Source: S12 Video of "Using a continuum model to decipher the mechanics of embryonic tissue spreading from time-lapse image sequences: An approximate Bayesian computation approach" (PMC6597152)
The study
The authors cut animal cap ectoderm from Xenopus laevis embryos (about stage 10), culture it on fibronectin, film it from above, and fit a 2D continuum mechanical model to the tissue edge and to internal deformation measured from pigment patterns.

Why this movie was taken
It compares one untreated explant (Explant #17, largest size group, initial area 2.14 mm²) with a simulation using the parameter set that gave the smallest error for this same explant. Left: brightfield stereoscope image of the pigmented epithelial surface, with the simulated edge (dark red line) and the experimental edge (light yellow dots). Right: colour map, at each grid node, of the absolute difference between experimental and computed density ratios (each frame versus 25 min later); pale yellow is zero, darker is larger. Printed below: boundary error D and density ratios error P for that frame. Images every 5 min, clock 0 to 570 min. Scale bar 500 µm.

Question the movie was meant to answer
How do the explant's outline and surface change over time, and how closely does the simulation match its edge and internal density changes, where and when?

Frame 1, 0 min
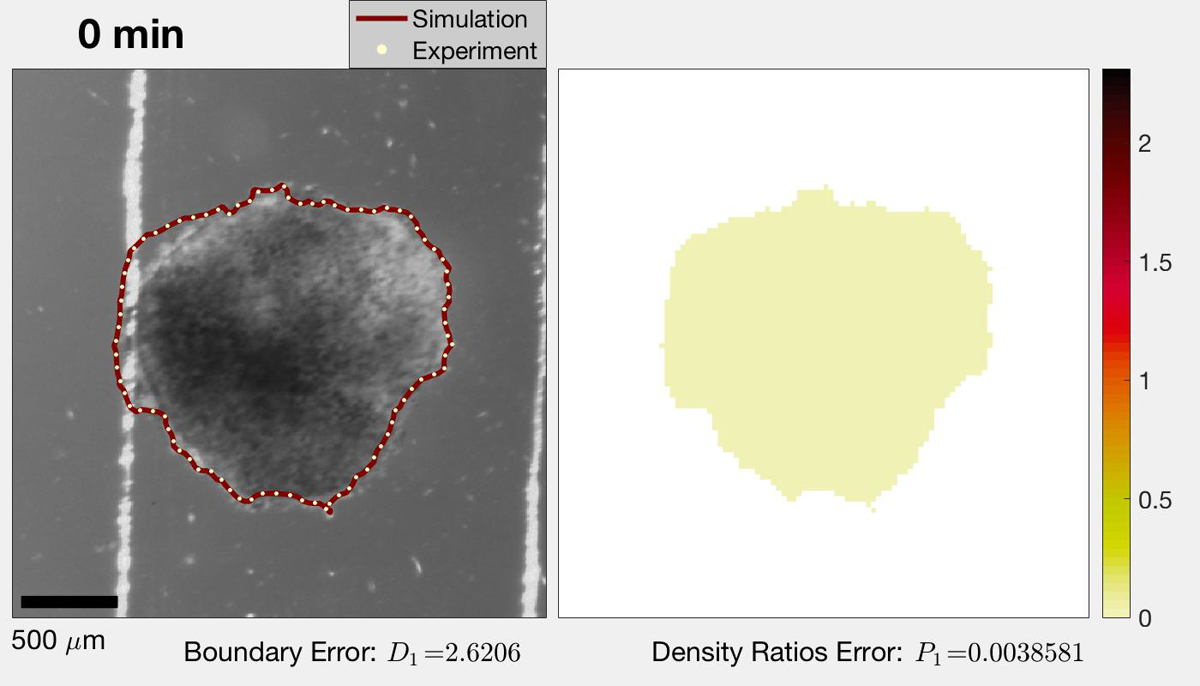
The explant is a piece of blastocoel roof ectoderm, built of two tissues: a superficial epithelium, whose junction-linked cells carry maternal melanin beneath their apical surface, and underlying deep cells. In the gastrula this ectoderm thins and spreads by epiboly, as deep cells intercalate radially and superficial cells flatten (PMC4865533). In other work, roof cells use integrin α5β1 to assemble fibronectin (PMC2871791), while cadherin adhesion and actomyosin hold the sheet together. On fibronectin, spreading should therefore reflect outward traction at the margin, opposed by tissue elasticity and substrate adhesion. The experiment asks whether a continuum sheet with such properties can reproduce both the advancing edge and the internal thinning.

The tissue is now compact and about 1.7-1.8 mm across, with a lobed, notched margin that probably retains the shape of the cut. The epithelium is unevenly pigmented, darkest on one side of the centre, and its mottling provides the natural texture for tracking deformation. A paler rim borders parts of it, perhaps exposed deep cells or thinner tissue; individual protrusions are not resolved. The dark flank rests against a bright streak, probably a scratch in the substrate. The simulated edge coincides with the measured one, as expected if the simulation starts from this outline, yet D reads 2.62, so it is not simple edge separation. Density ratios agree almost everywhere (P = 0.0039) over the first 25 min, a short test.

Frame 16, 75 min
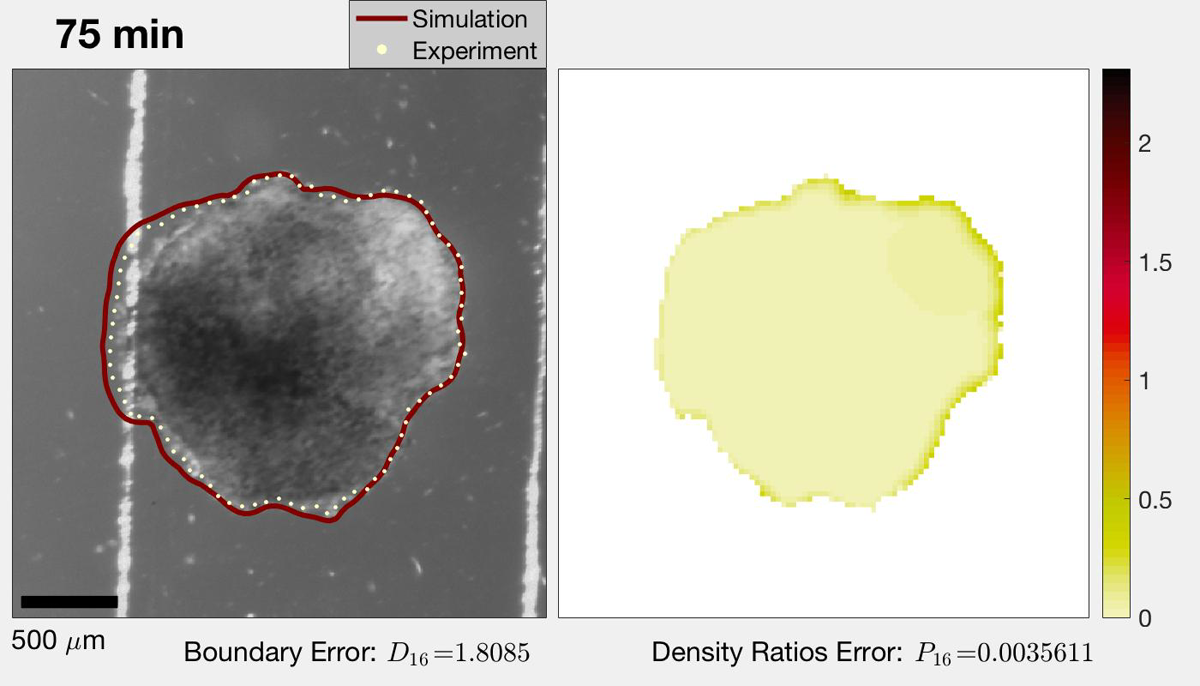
The ectoderm has begun to spread, but slowly and unevenly. Its paler flank has advanced about 70 µm and the upper margin about 50-60 µm. The lower lobe gains only about 25 µm, and the visible cells of the dark flank have hardly left the bright streak they rest against, although the outline drawn just beyond it gains about 25 µm. The cut edge is smoothing, as expected if line tension or junctional cohesion rounds off fine spikes. The paler flank also brightens, consistent with cells thinning and pigment diluting there, though changing surface curvature could do the same.

The model sheet pushes outward more evenly and, from the first 10 min, overshoots the darker flank. The real cells there are probably slower to adhere and generate traction, their tissue may be thicker or stiffer, or the streak may obstruct them. Density mismatch stays faint, in a band along the faster flank and a patch behind it. A companion strain map of this explant places the strongest expansion in that quadrant, with slight compression toward the dark flank and lower lobe, so strain really is uneven.

D drops to 0.79 by 5 min, then rises to 1.81 as the gap widens; P dips to 0.0028 at 10-20 min and recovers to 0.0036.

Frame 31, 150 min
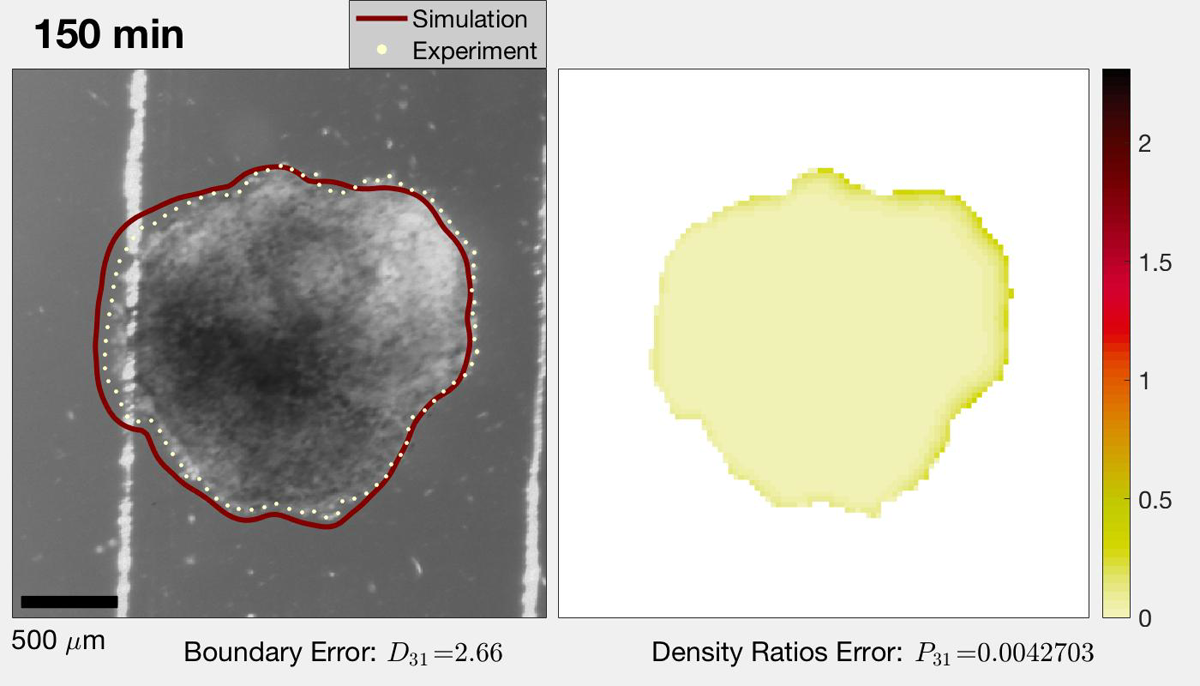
The ectoderm keeps spreading, and the difference between flanks grows. The pale flank advances roughly another 75 µm, near 60 µm/h, while the cells of the dark flank push only about 20 µm past the streak. Since no side moves inward, this is expansion with a directional bias rather than sliding of the whole explant. The bright, pale zone widens behind the fast edge while the dark core persists, consistent with thinning led from that margin. Deep cells there probably pull harder on fibronectin or began sooner, or the tissue is thinner and more compliant.

The model sheet advances more uniformly, by about 40 µm. It still overshoots the dark flank, but from about 110 min the real pale edge overtakes it. D therefore dips to 1.73 at 80-90 min, then climbs to 2.66. Density mismatch stays at the fast rim, and P rises from 0.0036 to 0.0043.

The patch behind this flank fades. The companion strain map shows expansion there declining too, so the patch probably marked a real early excess of stretching that is now evening out.

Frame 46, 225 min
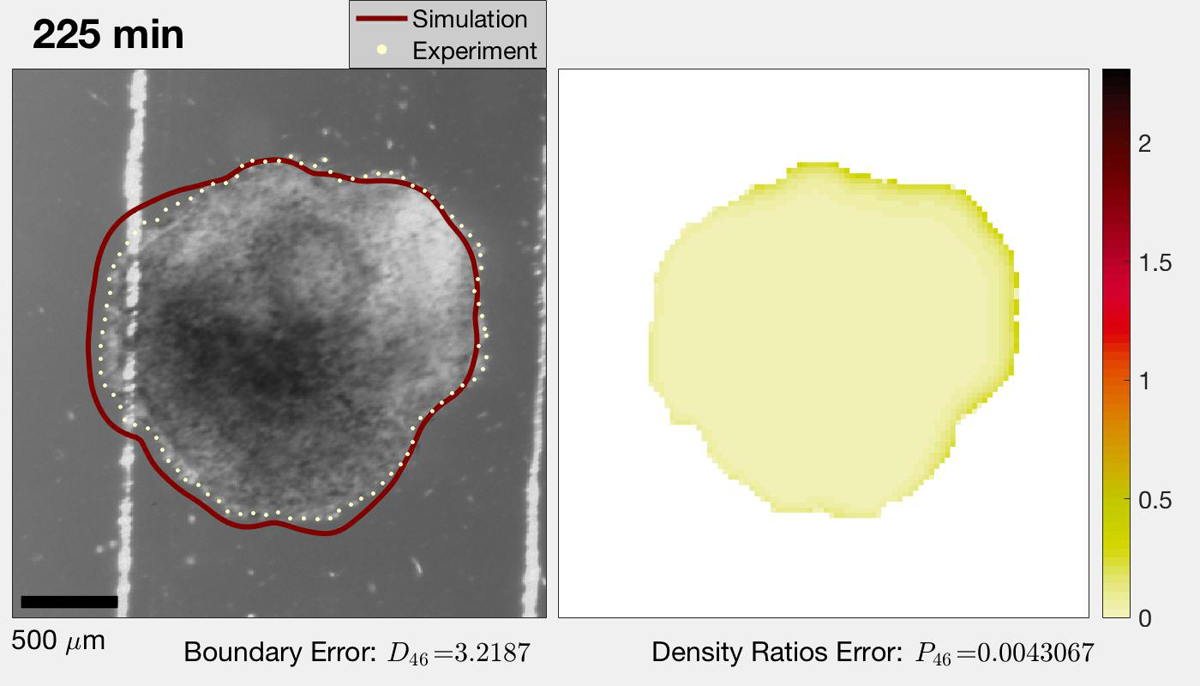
The ectoderm keeps expanding, but its bias toward the pale flank begins to weaken. Cells at the middle of that flank carry the edge out another 45 µm or so. From about 190 min its advance levels off, and between 190 and 195 min the upper corner snaps back about 30 µm into a smoother arc, probably a local loss of adhesion that releases tension in the sheet. The dark flank, nearly still until now, pushes visible cells about 50 µm beyond the streak, though the outline records only about 25 µm. The upper margin advances about 40 µm, and its notch fills in. The dark core persists beside a paler round patch that stands out more clearly, perhaps local thinning, though a change in surface relief could also produce it.

The model sheet still advances about 40-45 µm almost everywhere. It therefore lags the pale flank, overshoots the dark one and keeps a side notch that the real margin has smoothed, perhaps because line tension or cell rearrangement acts more strongly in the tissue. D climbs to 3.22, quickest before 175 min. P only fluctuates near 0.0043-0.0044; density mismatch stays at the rim, now spreading along the upper edge, while the interior matches well.

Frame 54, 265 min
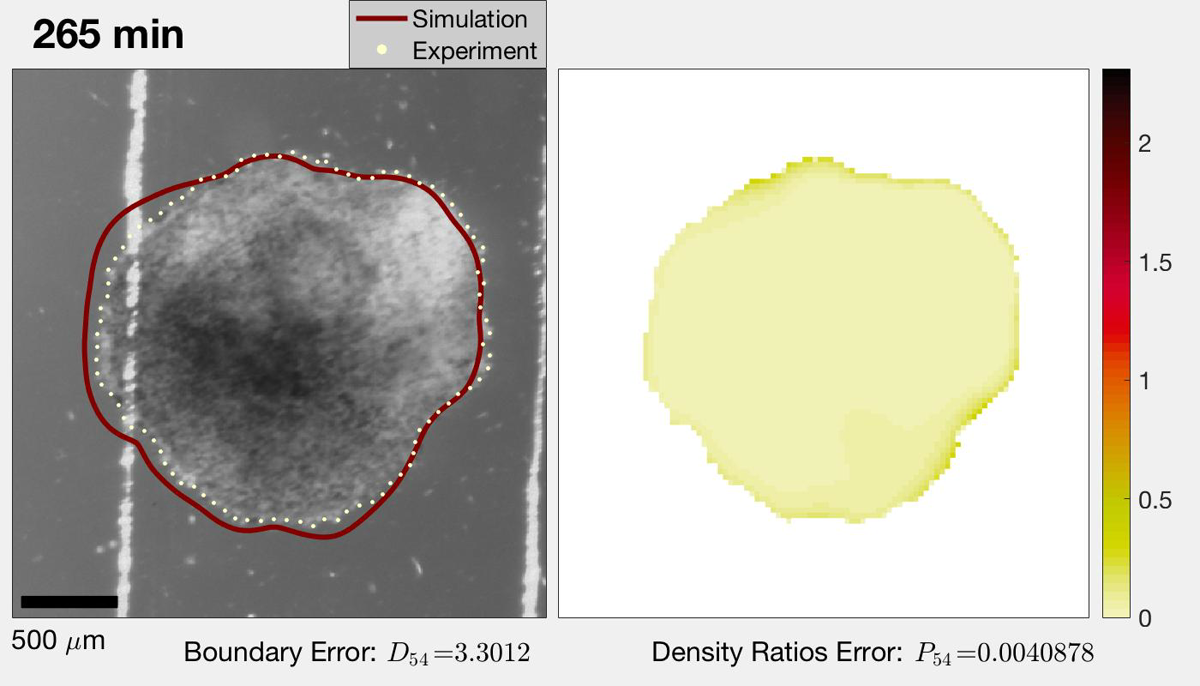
The ectoderm keeps spreading, but its pale flank loses its lead. Cells there carry the edge out only about 20-30 µm in 40 min, about 30-45 µm/h, compared with near 60 µm/h at its fastest, while the upper and lower margins gain roughly 25-30 µm each. The visible margin of the dark flank now moves about 40 µm, near 60 µm/h, although the outline there records only about 25 µm. Probably the early-spreading cells, already thinned, pull against greater elastic tension, while late-starting cells have gained traction. The upper corner of the pale flank has recovered the ground it lost. The dark core and paler round patch persist, so the pigment pattern is being stretched without obvious mixing.

The model sheet also advances about 20 µm, so existing gaps stop widening: D rises to 3.37 by 245 min, then levels near 3.3. P steps down to about 0.0041 at 250 min as mismatch fades along the pale rim. That step is abrupt while the edge is changing gradually, and each map looks 25 min ahead, so it may report coming deformation rather than present slowing. Weak mismatch shifts to the upper margin beside the dark flank, the side notch and a faint area in the lower lobe.

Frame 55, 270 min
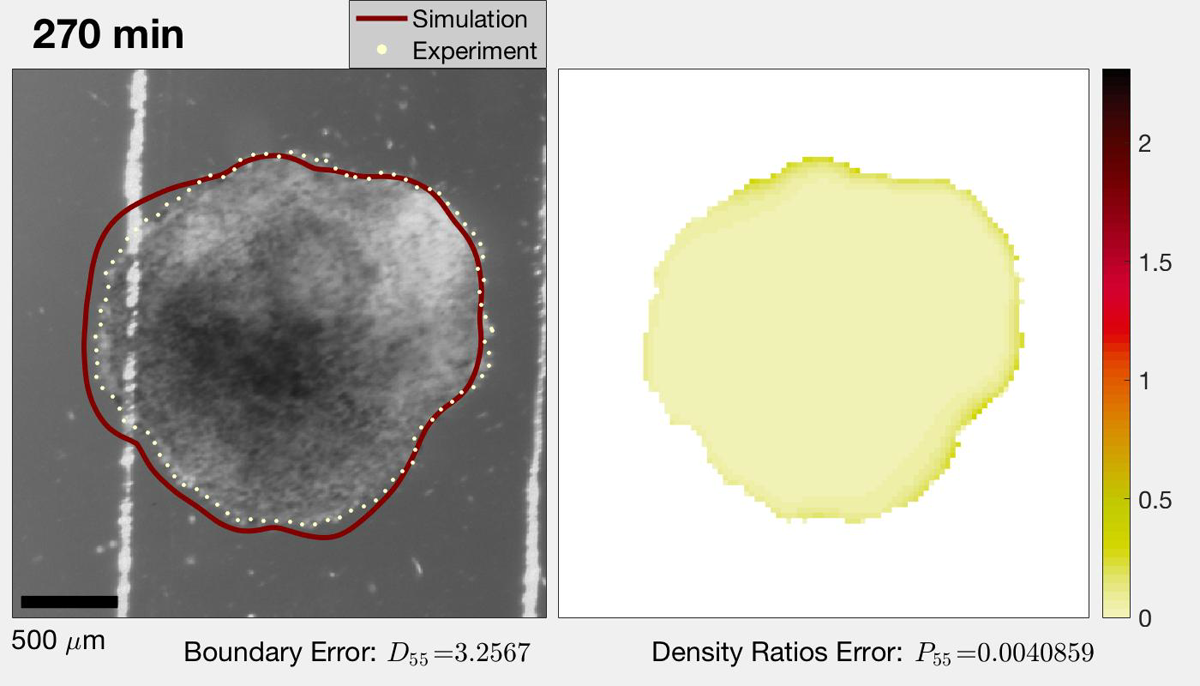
Most of the ectoderm scarcely changes in these 5 min, but the upper corner of the pale flank starts to give way. Its bright sheet edge draws in about 15-40 µm and becomes smoother, while the traced outline stays almost where it was. Cells there are probably losing grip against tension in the stretched sheet; the illumination also dims slightly at this moment, but dimming alone would not reshape one corner. Elsewhere the dark core and pale flank keep their pattern. One small point on the pale margin bulges about 10-15 µm farther out; a few marginal cells may be reaching ahead, but edge detection could produce the same bump.

The model still overshoots the dark flank and lower lobe. D slips from 3.30 to 3.26, too little to show convergence, and P holds at 0.0041. Faint density mismatch returns as a continuous band along the pale rim and side notch, while the lower-lobe patch has vanished, so neither should be read as a sustained strain change.

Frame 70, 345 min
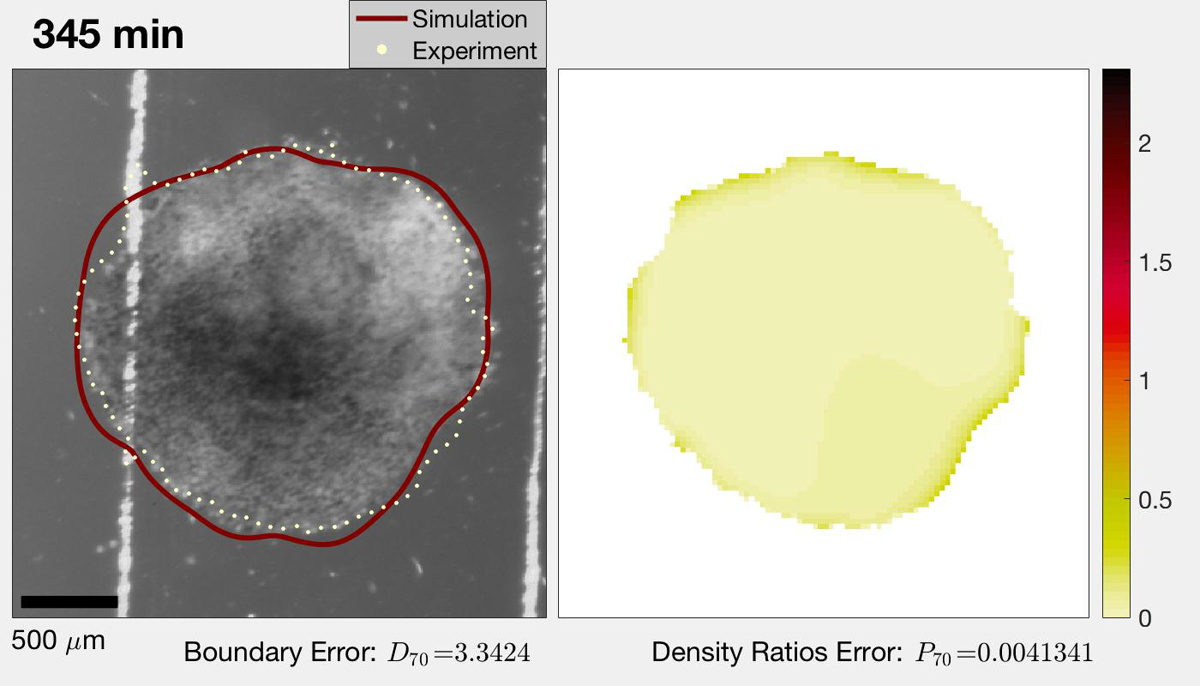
The ectoderm's pale flank tears loose and recoils. Between 270 and 280 min its sheet edge snaps back about 50-70 µm into a smooth, taut arc, leaving small bright clusters, probably marginal cells, attached outside it. It creeps out, slips again around 305-310 min and by 345 min has regained much of the loss. This looks like adhesion failing under stored tension; other epithelial sheets retract when their edge attachments are cut (PMC3167843). The outline stays on the stranded clusters until 310 min, then drops to the recoiled edge.

The dark flank meanwhile advances steadily, about 80-90 µm in 75 min, near 65-70 µm/h, supporting delayed traction. Its traced leap of roughly 75 µm at 310 min is not matched by the visible cells, which move smoothly. The side notch also fills in the outline, but the pigmented tissue there has gained only about 20-30 µm. The dark core hardly moves.

The model keeps expanding evenly, about 40 µm. It now overshoots the upper pale flank and lags the traced notch: D peaks near 3.63 at 310 min, with the outline change, and returns to 3.34. P peaks near 0.0046 at 285 min, when the map first compares with the 310 min frame, then falls to 0.0041, so that peak probably includes the re-tracing.

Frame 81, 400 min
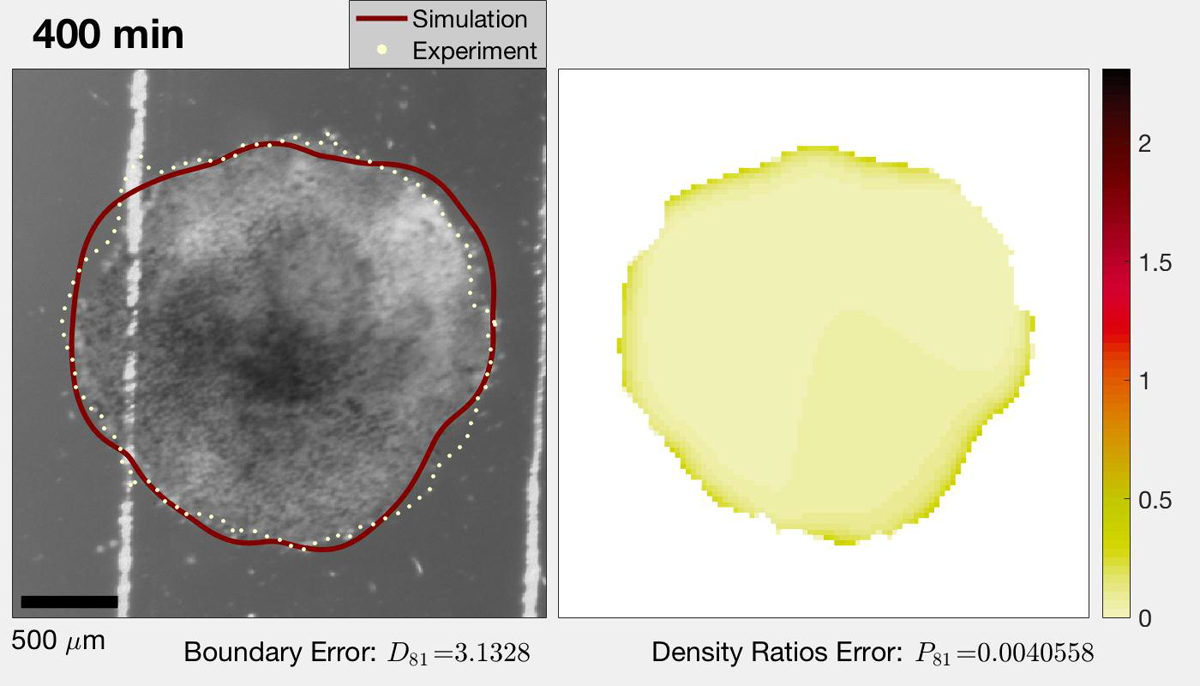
The ectoderm keeps spreading, now led by the dark flank and the lower lobe. The dark flank's margin moves out about 60-65 µm near its middle in 55 min and reaches the model edge, with the outline slightly beyond it. The lower margin gains about 70 µm and nearly closes its gap, and the upper rim advances about 45 µm. Deep cells along the late-starting margins are probably still pulling strongly. This sustained advance supports delayed traction.

The upper pale flank makes almost no net progress because it keeps slipping. Its sheet edge creeps outward, then snaps back about 30 µm near 350 min and about 50 µm between 375 and 380 min, again stranding bright clusters outside a smooth arc. Adhesions there probably form but fail as tension builds, a stick-slip cycle rather than a quiet stall. The traced edge steps abruptly to a neighbouring point that stays attached. The dark core keeps its place.

The model gains only 25-30 µm, overshooting the slipping flank and lagging at the side notch, where the outline runs ahead of the pigmented tissue. D dips to 2.93 at 370 min, then returns to about 3.1, so local gains are partly offset elsewhere. P stays near 0.0041, with mismatch mainly at the rim and a faint, fluctuating interior wedge.

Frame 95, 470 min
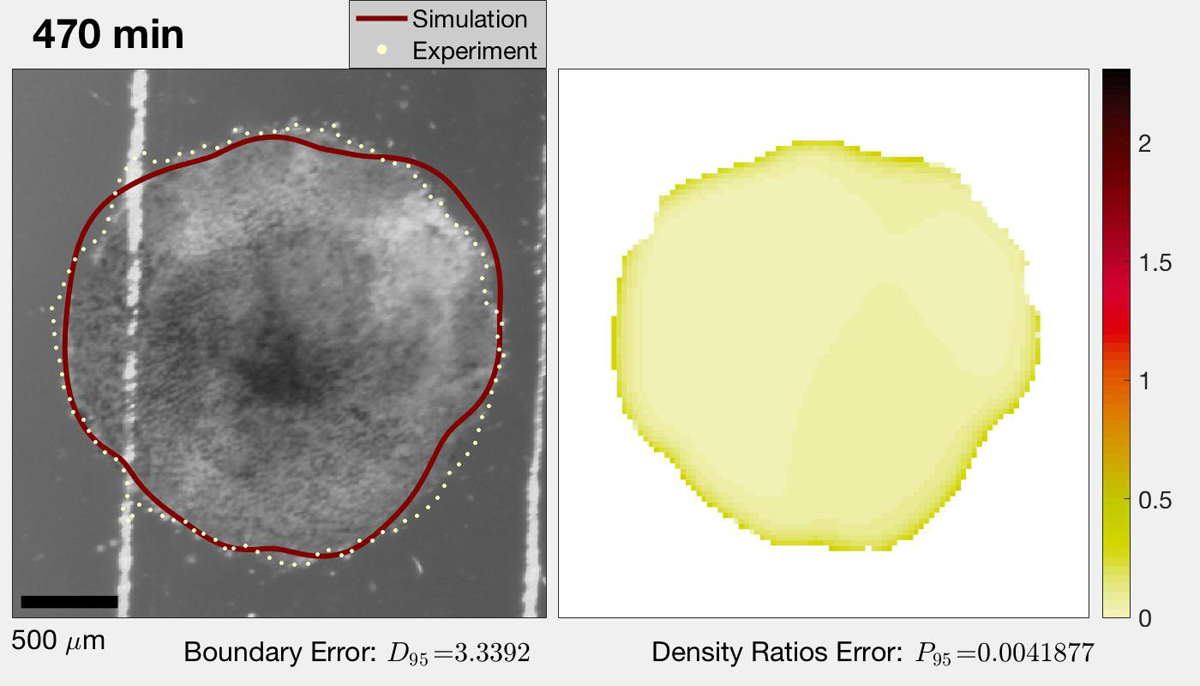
The ectoderm is still spreading without obvious slowing, and the advance is again shared around most of its rim. The dark flank moves out about 50 µm and the upper margin about 60 µm in 70 min, near 45-50 µm/h, while the bottom gains about 100 µm, near 90 µm/h, and crosses the model edge. Sustained advance after this much expansion suggests that cell rearrangement or relaxation is relieving elastic tension. Radial intercalation of deep cells spreads the intact gastrula ectoderm (PMC4865533), but is not visible here.

The pale flank resumes after a minor slip near 405 min, gaining roughly 60 µm along its lower part but little at its upper corner. Its cells have probably regained grip, though it still lies inside the simulation. The dark core stays put.

The model advances only 30-40 µm, so it now trails the dark flank, the upper margin and the bottom, as well as the side notch. D rises unsteadily to 3.34 and P edges up to 0.0042. Mismatch remains mainly at the rim; the interior zones shift their borders, so they do not mark a fixed group of cells.

